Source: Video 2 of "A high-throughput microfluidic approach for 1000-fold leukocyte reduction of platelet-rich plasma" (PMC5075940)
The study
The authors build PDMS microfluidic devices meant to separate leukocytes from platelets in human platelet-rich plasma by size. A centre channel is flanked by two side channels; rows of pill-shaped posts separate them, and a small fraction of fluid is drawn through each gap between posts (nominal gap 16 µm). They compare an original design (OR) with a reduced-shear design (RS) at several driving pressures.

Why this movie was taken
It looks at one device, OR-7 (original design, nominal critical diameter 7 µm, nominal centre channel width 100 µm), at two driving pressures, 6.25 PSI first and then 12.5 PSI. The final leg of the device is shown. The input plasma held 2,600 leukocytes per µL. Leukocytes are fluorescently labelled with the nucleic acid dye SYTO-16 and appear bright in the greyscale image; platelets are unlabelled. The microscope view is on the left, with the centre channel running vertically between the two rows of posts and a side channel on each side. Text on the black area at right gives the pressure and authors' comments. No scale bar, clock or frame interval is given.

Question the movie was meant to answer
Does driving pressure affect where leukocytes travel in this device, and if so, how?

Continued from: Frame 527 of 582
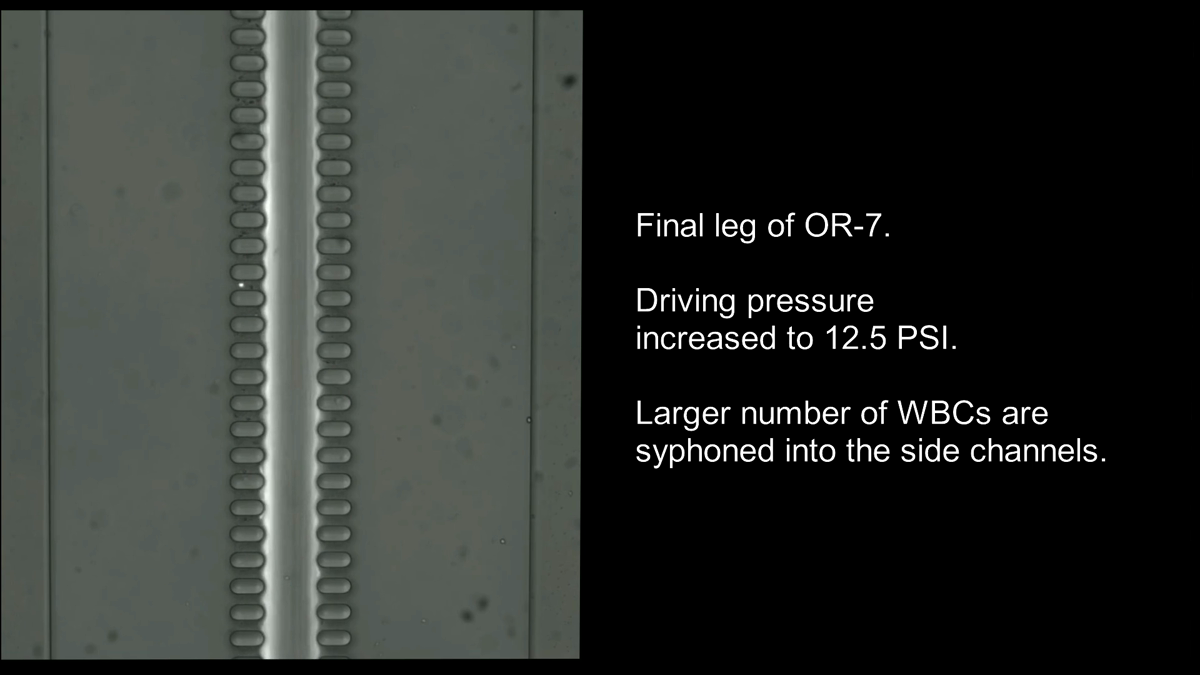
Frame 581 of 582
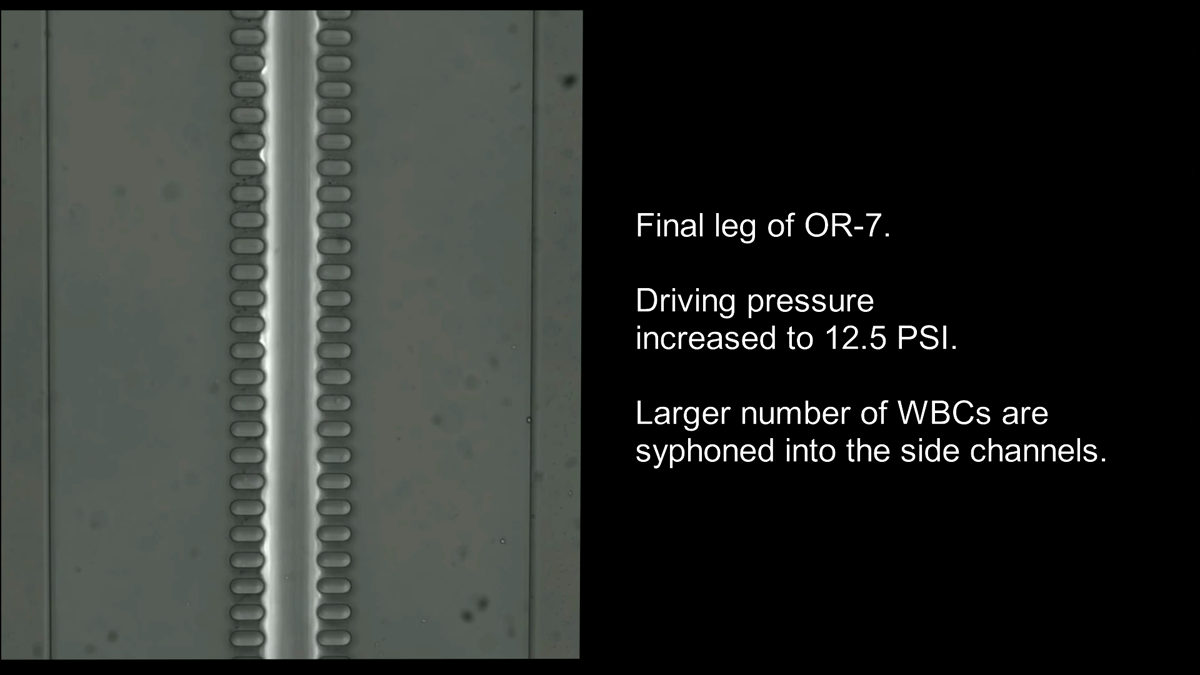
Leukocytes keep crossing completely from the centre channel at 12.5 PSI, and each exit can be followed. The bright cell already deep in a gap leaves it at about frame 532 and is swept down the side channel. Two more then use one neighbouring upstream gap in succession: the first crosses between about frames 537 and 555, and the second follows while the first is still inside and leaves at about frame 571. All three curve around the next post as they exit and stretch into faint streaks. A fourth escaped cell runs the whole length of the view in the same side channel at frames 558–564, having left upstream. By the current frame no bright cell is visible deep in a gap.

Two successive crossings show that the first cell did not plug the gap, and suggest either cells arriving close together or locally stronger siphoning. Most leukocytes remain in the bands, so a minority is shifted outward, as the caption says.

The movie does not show the cause. PDMS bulging that raises the siphoned fraction is a strong candidate, since it has been reported at higher driving pressure in a later device of this type [PMC9376077]; shear-driven cell deformation could add to it. Without counts per cell delivered, greater throughput cannot be excluded.

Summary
Human leukocytes travel along two rows of posts while each gap draws off a thin layer of plasma. Platelets small enough to lie in that layer should leave with it; faint unlabelled specks, probably platelets or small clumps, do drift outward through the gaps. Leukocytes, whose centres lie farther from the posts, should be bumped back and concentrated.

At the 6.25 PSI label (frames 1–296; no clock is given), SYTO-16-labelled leukocytes form two scalloped bands against the posts. Cells brighten briefly at gap mouths, but none is seen to complete a crossing. Escaped cells, two at frames 60–74 and one at 96–116, pass along one side channel from upstream. From about frame 180 the flow speeds up although the label is unchanged: later escapees make longer, fainter streaks, and specks in one row's gaps drift faster, from about 0.2–0.3 to 0.6–0.8 and eventually about 1 image pixel per frame. The caption is absent at 297–303, and 12.5 PSI is labelled from 304.

Most leukocytes still follow the posts at 12.5 PSI, but at least eleven SYTO-16 bodies cross gaps. Eight are sharply focused in one row, three of them small, and three are diffuse in the other, probably out-of-focus cells. Eight of the eleven can be seen leaving into a side channel. No lasting clog is seen.

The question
Partly answered. At the higher pressure a minority of leukocytes passes through the gaps into the side channels, while most keep to the posts. The evidence is the contrast between no complete crossing in view at frames 1–303 and at least eleven at frames 305–571. In the authors' companion movie of the reduced-shear device at the same two pressures, the detection that finds the brighter crossings here finds none, so a pressure rise alone need not cause them.

Two cautions remain. The flow had already risen before the label changed, so the caption is not an exact marker of pressure. Faster escapees blur toward invisibility, so cells arriving from upstream cannot be compared fairly.

The movie does not show whether each cell's chance of escape rises, or why. Specks in one row's gaps speed up three- to fourfold, more than doubled pressure would give in a rigid device, and the bands press a few micrometres closer to the gaps, most clearly on one row. Both fit PDMS bulging, which raised the siphoned fraction in a later device of this type [PMC9376077], but the speed in the centre channel was not measured. Cell deformation, inertia and greater throughput remain possible. This is one device, at one site, without a return to low pressure.

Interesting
1. Leukocytes change their balance between the post rows. One band begins brighter, but the other overtakes it near frames 281–301 and its row then carries the sharply focused crossings; the opposite row carries only diffuse ones, as if cells there lie at another depth. The switch is clear, its cause is not. Unequal bulging or siphoning could explain it. Test: measure speed and cell count on each side with tracer beads while stepping the pressure up and down.

2. Bright leukocytes cross gaps at about 0.7–1.2 image pixels per frame, close to the average for unlabelled specks there, so they ride the leakage flow and need not be adhering. Small spots cross at about 1.6–2.2. The difference is measured in only a few cells; wall drag on large cells or a different depth could explain it. Test: track beads of several sizes through the gaps at known depths.

3. Cells in the same band meet different fates: most return, a few escape, and some escapees look small. Small or soft leukocytes could be lost selectively; a related design deliberately sends lymphocytes out with the smaller cells [PMC11850925]. This is speculative, since bright, larger cells escape too. Test: type and size cells from both outlets, and repeat with stiffened (fixed) leukocytes and in a rigid plastic device.

